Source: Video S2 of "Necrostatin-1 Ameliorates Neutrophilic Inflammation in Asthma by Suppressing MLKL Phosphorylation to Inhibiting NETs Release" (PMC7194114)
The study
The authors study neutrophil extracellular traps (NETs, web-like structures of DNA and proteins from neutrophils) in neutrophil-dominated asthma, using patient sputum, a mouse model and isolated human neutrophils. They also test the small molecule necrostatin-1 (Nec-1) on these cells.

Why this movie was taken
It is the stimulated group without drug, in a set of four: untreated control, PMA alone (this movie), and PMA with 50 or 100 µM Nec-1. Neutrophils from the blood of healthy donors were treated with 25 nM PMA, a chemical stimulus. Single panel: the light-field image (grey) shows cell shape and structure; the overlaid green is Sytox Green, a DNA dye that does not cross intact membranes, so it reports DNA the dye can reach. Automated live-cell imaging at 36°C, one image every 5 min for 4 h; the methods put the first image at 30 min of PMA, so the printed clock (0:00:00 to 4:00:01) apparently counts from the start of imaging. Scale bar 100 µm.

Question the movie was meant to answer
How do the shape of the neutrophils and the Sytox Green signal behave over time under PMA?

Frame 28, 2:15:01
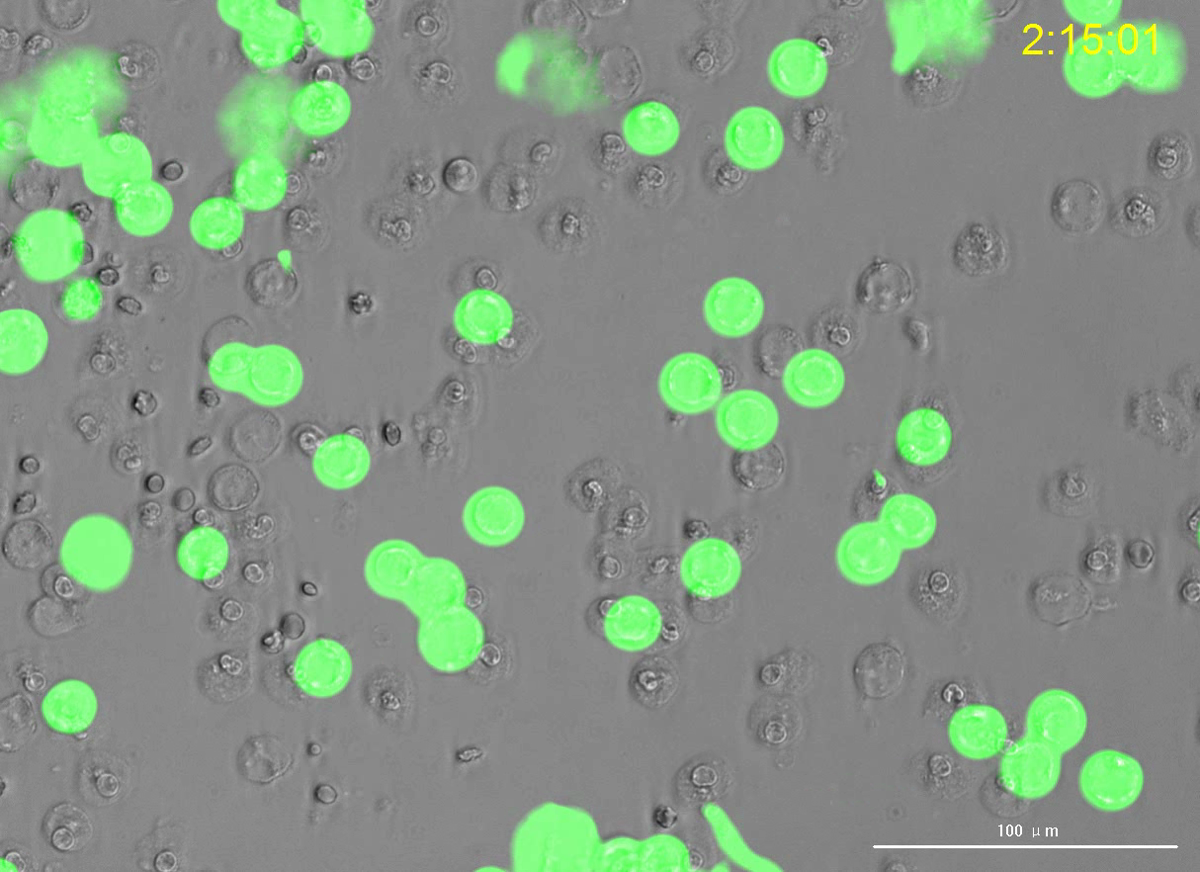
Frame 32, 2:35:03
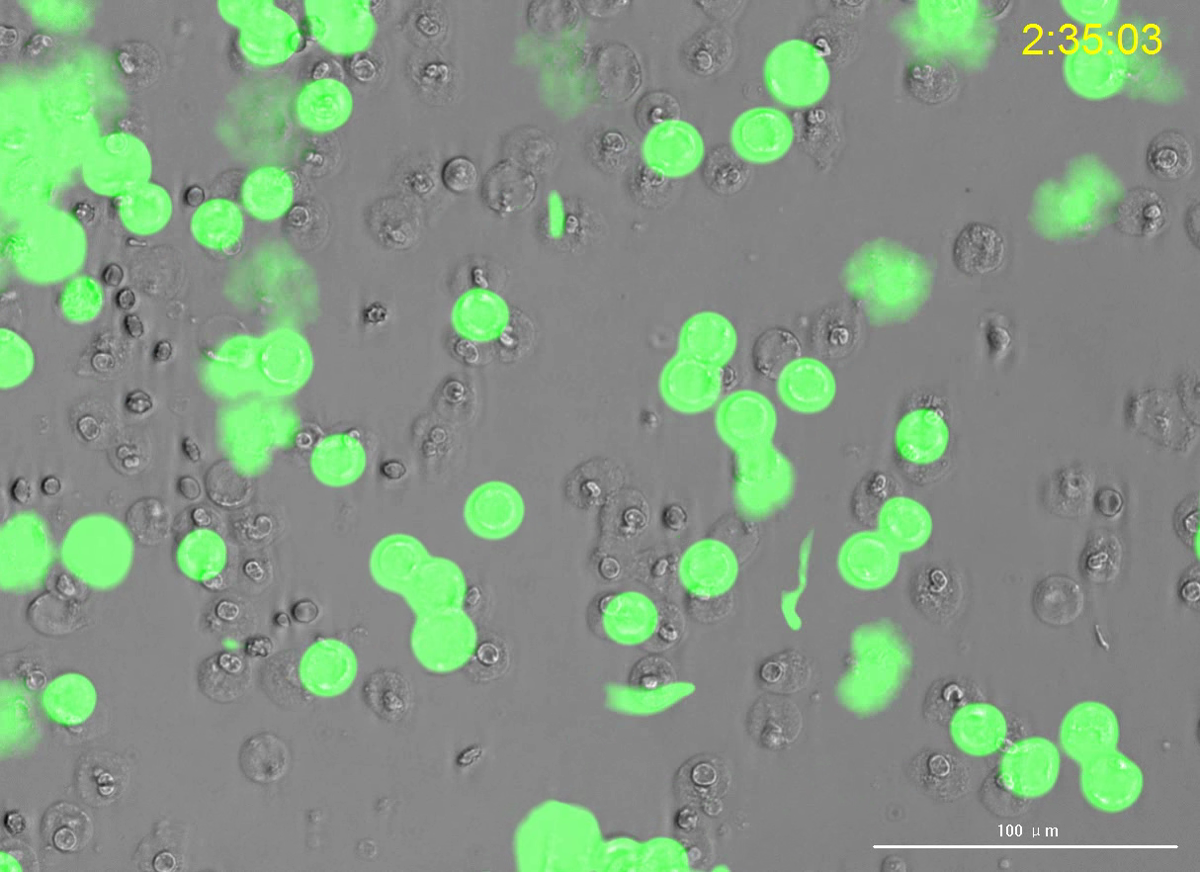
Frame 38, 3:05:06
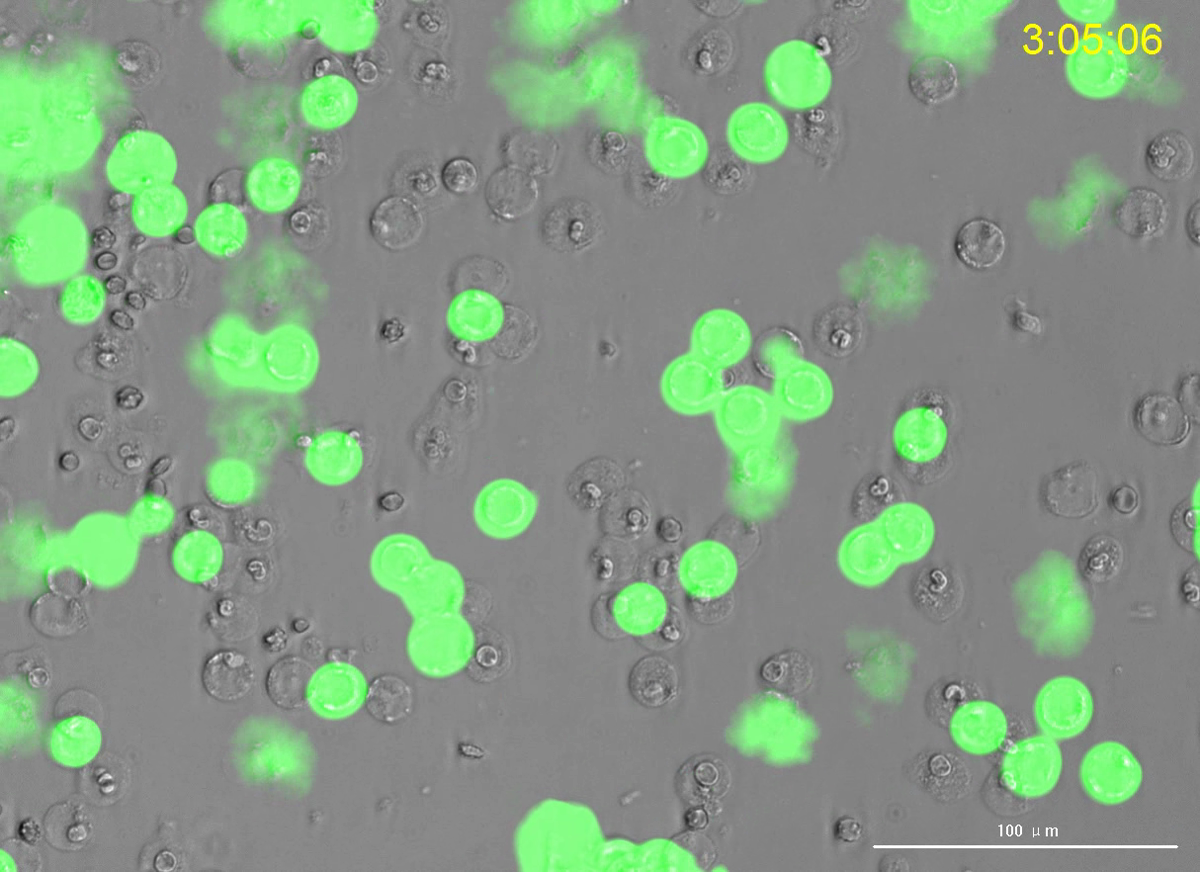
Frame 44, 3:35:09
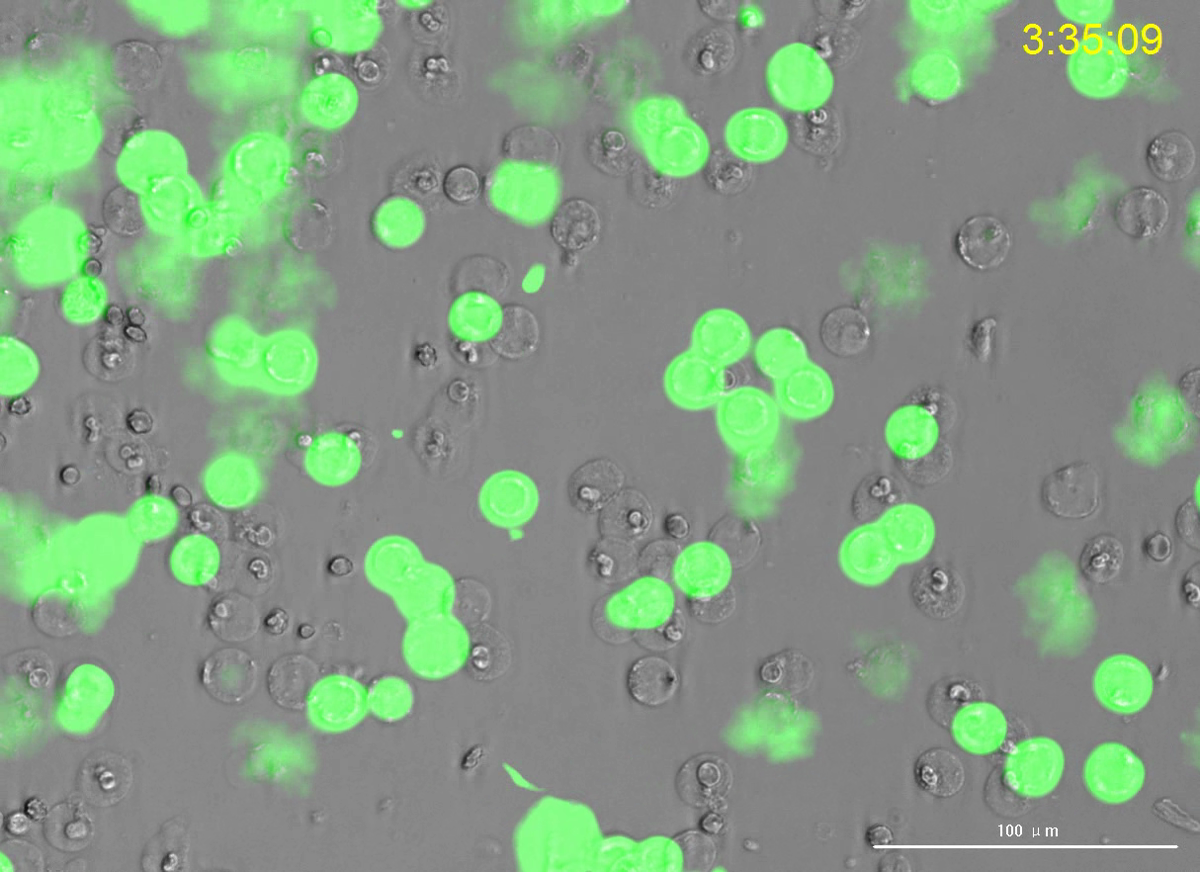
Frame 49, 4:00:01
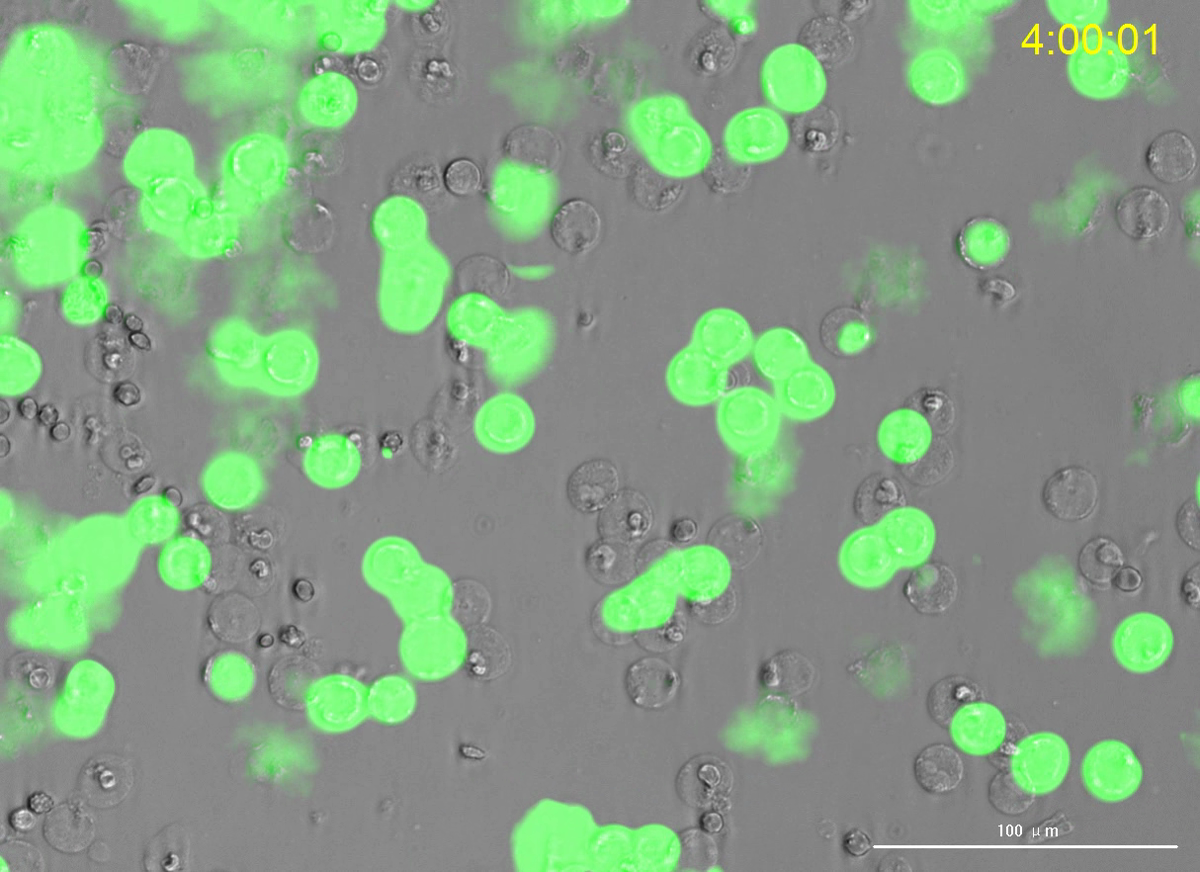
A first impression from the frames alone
The outcome of membrane failure shifts with time: early breachers mostly explode, late breachers mostly retain their DNA. At least nine clouds form between 2:15 and 2:35. After about 2:40, slow confined staining becomes common, and it outnumbers clear clouds in the last 25 min. A simple asynchronous population with one programme would keep the same cloud fraction. The shift suggests that slower cells have less complete chromatin loosening, less oxidant or protease activity, or a different death pathway, or that medium conditions change as DNA and proteases accumulate. Late confined cells may also simply not have had time to burst.

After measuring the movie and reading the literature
Dying neutrophils burst early, less uniformly later
In one movie of PMA-treated human neutrophils, 16 of 18 clearly seen cells that let dye in before about 2 h 50 min burst into a DNA cloud, against 5 of 14 later ones, but the difference weakens to borderline when the choice of time cut and the clouds hidden behind older ones are allowed for.

The claim first, with what speaks against it. It needs replicate PMA wells and longer imaging, and neither exists. In this one field, 16 of 18 clear breaches before frame 35 (2:50) became DNA clouds, against 5 of 14 later (nominal p=0.003). The cut was picked after looking; allowing for that, p is 0.040, and 0.076 once clouds hidden behind older clouds are added. Nor is the change steady: with hidden clouds and one converting cell, frames 35-40 give 3 clouds to 5 confined, but frames 41-49 give 7 to 3. The statement that confined cells outnumber clouds in the last 25 min does not hold.

What is clearly seen is two ways for a swollen, rounded neutrophil to let dye in. In one, the cell lights within a frame or so and a ragged cloud spreads and mostly fades (14 measured). In the other, a central spot brightens over one to three frames inside a round outline (10 measured). The two overlap at one frame, and I chose the groups by appearance. Nine of the ten slow cells did not burst during 20-80 min of follow-up; one burst ten minutes after staining. So most late confined cells are not simply awaiting rupture within the filmed time, although longer imaging could change this.

Both modes occur at the same moment in the same medium, and late clouds light up as fast as early ones, which speaks against loss of dye or a well-wide change, though medium exchange was not tested. In the Nec-1 wells the slow mode is present by 1:20-1:40 and predominates; at 100 µM, bursts and slow leaks show no detectable difference in timing (7/1 and 23/8 before/after frame 35, p=0.65). Late clock time is therefore not required for confinement. The control frames viewed show no breaches.

The cause is untested. Chromatin, proteases, oxidants and MLKL were not imaged, and cells of both kinds look alike by eye just before breach.

The source paper reports rupture against retention between treatments and plots mean fluorescence; it does not follow outcome against time within PMA in what I read. Nearest is PMC5529471, which separates NETs from small Sytox-positive cells by area in live imaging; PMC6138659 describes the swelling-to-rupture sequence. What is left as new is only the ordering of two known outcomes by time in one well, suggestive and unreplicated.

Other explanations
1. Chance or selective cut in one field: about 25%. For: corrected p 0.04-0.08, no progressive trend. Against: 16 of the first 18 clear events were clouds.
2. Hidden late clouds (older clouds mask new ones): about 15%. For: adding 6 visible hidden ones lifts the late cloud share from 5/14 to 10/18. Against: a gap remains, nominal p=0.027.
3. Follow-up too short: about 8%. For: one slow cell burst 10 min after staining. Against: 9/10 did not in 20-80 min; the difference exists at matched +15 min (nominal p=0.008).
4. Medium or dye change: about 5%. Against: late clouds at frames 42, 44, 46 still lit up within 0-1 frame while neighbours leaked slowly. Medium exchange was not done, so local effects are not excluded.
5. Focus or display artefact: about 2%. Both kinds of object are in the same frames; the overlay ceiling is constant.
A separate late death path (e.g. secondary necrosis) is not distinguishable here and is a version of the best explanation. The control well showing no breaches argues against ordinary ageing.

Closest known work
Nearest: PMC5529471 (opened, passages): live Sytox imaging of single human neutrophils separates NETs (>68 µm²) from Sytox-positive cells that stay small over 4 h. Same: the two outcomes. Differs: passages read give no outcome against breach time under PMA.
PMC6138659 (opened, passages): PMA phases, rounding, rupture by chromatin swelling, onset histogram of 139 cells. Same sequence and asynchrony; no retained-DNA fraction against time in the passages read.
PMC5423591 (opened, passages): PMA swelling then extrusion; ionomycin early porosity then slow leak; DNA kept in necrosis or apoptosis. Modes differ by stimulus there, by cell here.
PMC13012954 (opened, passages): 'disintegrated nucleus' against 'NETosis' stages over time in dHL-60 and mouse cells; low PMA gives disintegration with little release.
PMC6781793 (opened, passages): adhesion; not the same question.
PMC7132277 could not be opened. PMC5670218 and PMC6060161: openings only.
Left as possibly new: only the ordering of the two known outcomes by breach time inside one PMA well.

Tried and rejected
Raw automatic event counts: drifting bright discs and streaks enter as false events; curated with montages.
Total green area: old clouds persist, so it cannot give outcome per breach.
The large object at frames 46-49, moving from (440,90) to (410,260): drifts, not counted.
A steady early-to-late decline in clouds: rejected by the frame 41 cut.
Kinetics as an independent predictor of outcome: withdrawn; groups overlap at one frame and were picked by appearance.
Events before frame 19: start bright, unlike slow ramps; read as drifting objects from stills, not montaged, so an early confined or burst cell there is not fully excluded.

